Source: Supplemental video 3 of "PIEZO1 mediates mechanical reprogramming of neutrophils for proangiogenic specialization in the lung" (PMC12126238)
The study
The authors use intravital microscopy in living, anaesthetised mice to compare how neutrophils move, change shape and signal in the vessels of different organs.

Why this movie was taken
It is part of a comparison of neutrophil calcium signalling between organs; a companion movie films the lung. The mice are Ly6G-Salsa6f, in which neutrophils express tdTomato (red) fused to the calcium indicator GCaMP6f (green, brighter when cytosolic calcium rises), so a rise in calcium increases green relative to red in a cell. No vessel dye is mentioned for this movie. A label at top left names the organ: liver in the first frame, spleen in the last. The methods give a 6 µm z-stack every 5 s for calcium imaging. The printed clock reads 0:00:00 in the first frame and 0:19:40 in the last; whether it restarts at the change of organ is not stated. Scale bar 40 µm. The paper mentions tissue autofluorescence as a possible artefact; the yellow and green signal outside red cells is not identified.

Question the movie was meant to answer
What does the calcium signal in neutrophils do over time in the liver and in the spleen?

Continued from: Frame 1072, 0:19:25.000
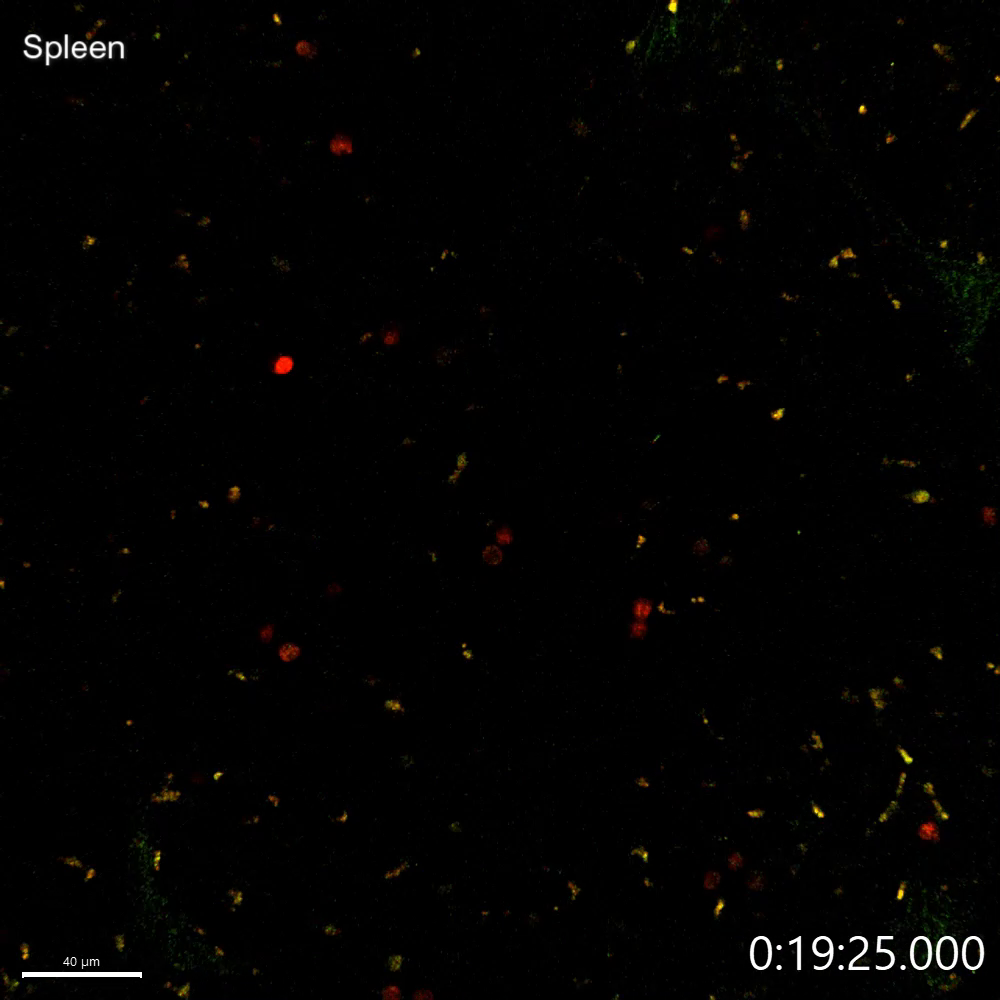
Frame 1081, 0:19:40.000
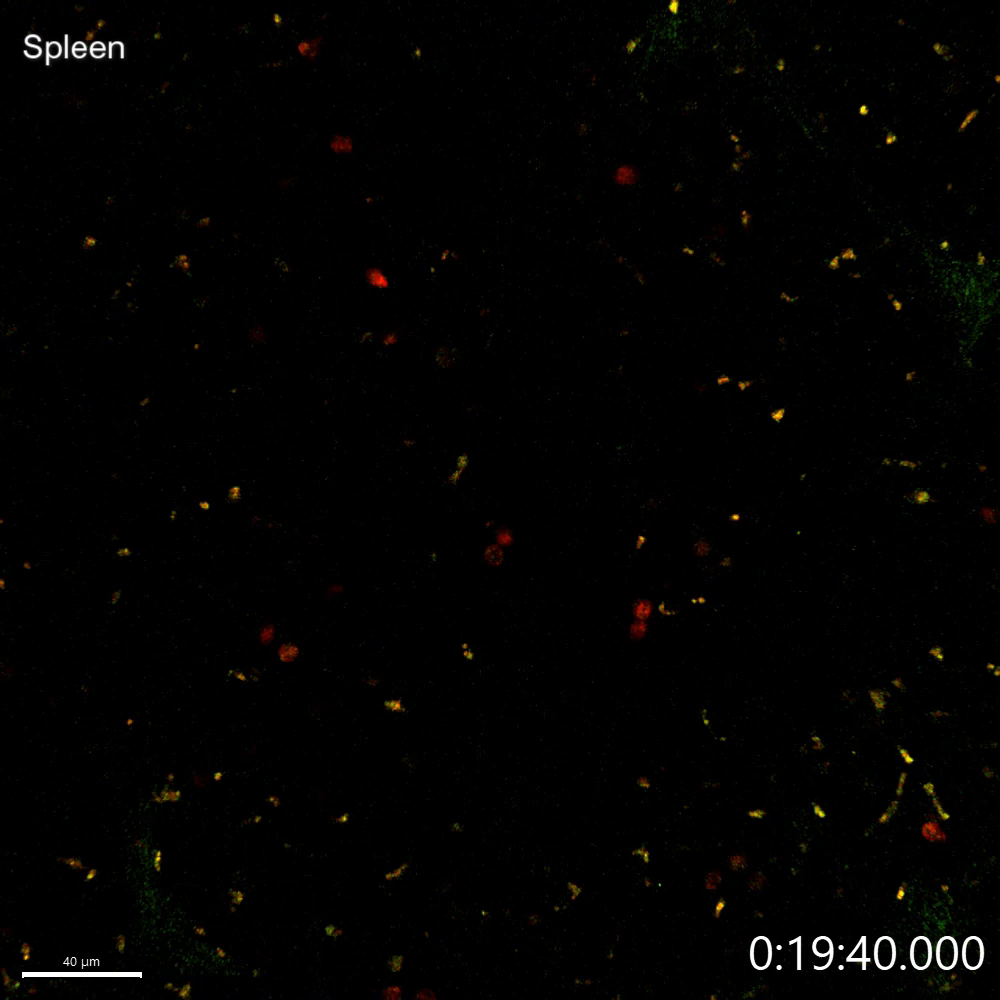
The spleen ends as it ran: most neutrophils stay lodged while a few pass through within seconds. The exceptionally bright neutrophil is gone by 19:30, so it was probably in transit. A bright, elongated cell appears about 42 µm away at 19:40, but nothing links them in between, so it may be a second passing cell. Another neutrophil, faint near the top at 19:35, sharpens at the same site by 19:40, as if arriving or rising into the imaged depth. The cell captured earlier in the left group loses its round tdTomato outline, leaving a small orange spot that probably includes autofluorescence rather than signalling calcium. The central, lower-left and lower-right groups barely shift.

None of these cells gains GCaMP6f clearly. Liver and spleen neutrophils therefore mostly keep low apparent calcium through arrest, crawling and release. The exceptions are splenic and short: the two early transients in lodged cells and the double signal at 11:00, each over within about 30 s. Only events shorter than the 5 s sampling, or smaller than the background, could still be hidden.

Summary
Liver and spleen both hold neutrophils as blood passes, but in different ways. In the liver, where sinusoids probably confine the cells, most neutrophils are seen for under 20 s. A few are held for minutes, such as the central cell (6:00 to 8:20) and the top-edge cell (10:40 to 17:40). Six newcomers appeared by 15:50 and five had left by 16:45, so retention is mostly brief and reversible.

In the spleen, probably red pulp, most neutrophils are round and stay near their sites for many minutes, as if lodged or loosely adherent. Other work describes a resident neutrophil population in mouse red pulp [PMC8089477]. A minority crawl in short bursts (7:55 to 8:45, 12:55 to 13:35), and others arrive, leave or flash past (4:10, 19:25).

Most neutrophils stay tdTomato-dominated while held, crawling or leaving. Three splenic cells break this pattern with brief GCaMP6f rises. Long-held cells slowly lose tdTomato, probably largely by bleaching, while newcomers arrive bright.

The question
Largely answered. In the liver, neutrophil calcium stays low and flat at every 5 s sample: no cell, whether passing, arrested or crawling, shows a transient. The apparent bright side of the top-edge cell is a fixed autofluorescent patch.

In the spleen, calcium is low most of the time but not silent. The middle cell of the trio jumps at 0:10 to about eight times its resting green-to-red ratio and has mostly recovered by 0:30. A round neutrophil beside an autofluorescent strand peaks at 0:00 and 0:20, then turns tdTomato-dominated before it disappears. A top-edge cell rises about fourfold at 11:00, peaks again at 11:10 and is back by 11:15. Neighbouring neutrophils do not change, so these are events in single cells. They also show that the recording could have revealed similar signals in the liver.

Three events in one spleen field are too few to rank the organs. Events under 5 s, small or local rises, and cells crossing in one sample could be missed.

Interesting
1. Two of the three splenic calcium signals have two peaks, 10 to 20 s apart, and the cell at 11:00 pushes out a tongue as its calcium falls. Calcium may help a lodged neutrophil change shape or respond to a contact. The signals are clear, their trigger unknown. Count events per cell-hour in more fields, image faster with labelled macrophages, and test Piezo1 or chemokine-receptor blockade.

2. Splenic neutrophils gather in close groups. A trio present at the start loosens but stays together to 19:40, when central residents lie in pairs about 7 µm apart. They may share a niche, a narrow passage or a mutual attractant. The grouping is clear, its cause uncertain. Compare spacing with randomised positions, label sinuses and macrophages, and block LTB4 receptors.

3. Different liver neutrophils stop at the same sinusoid sites. One right-hand site holds cells at 3:50, 4:35 to 4:55 and 15:50 to 16:10; another is occupied at 1:00, 8:20, 11:00 and 15:50. This suggests a narrowing or an adhesive patch, perhaps a Kupffer cell, though a busy flow path could give the same pattern. Confidence is moderate. Test with a vessel dye, F4/80 labelling and integrin or CD44 blockade.

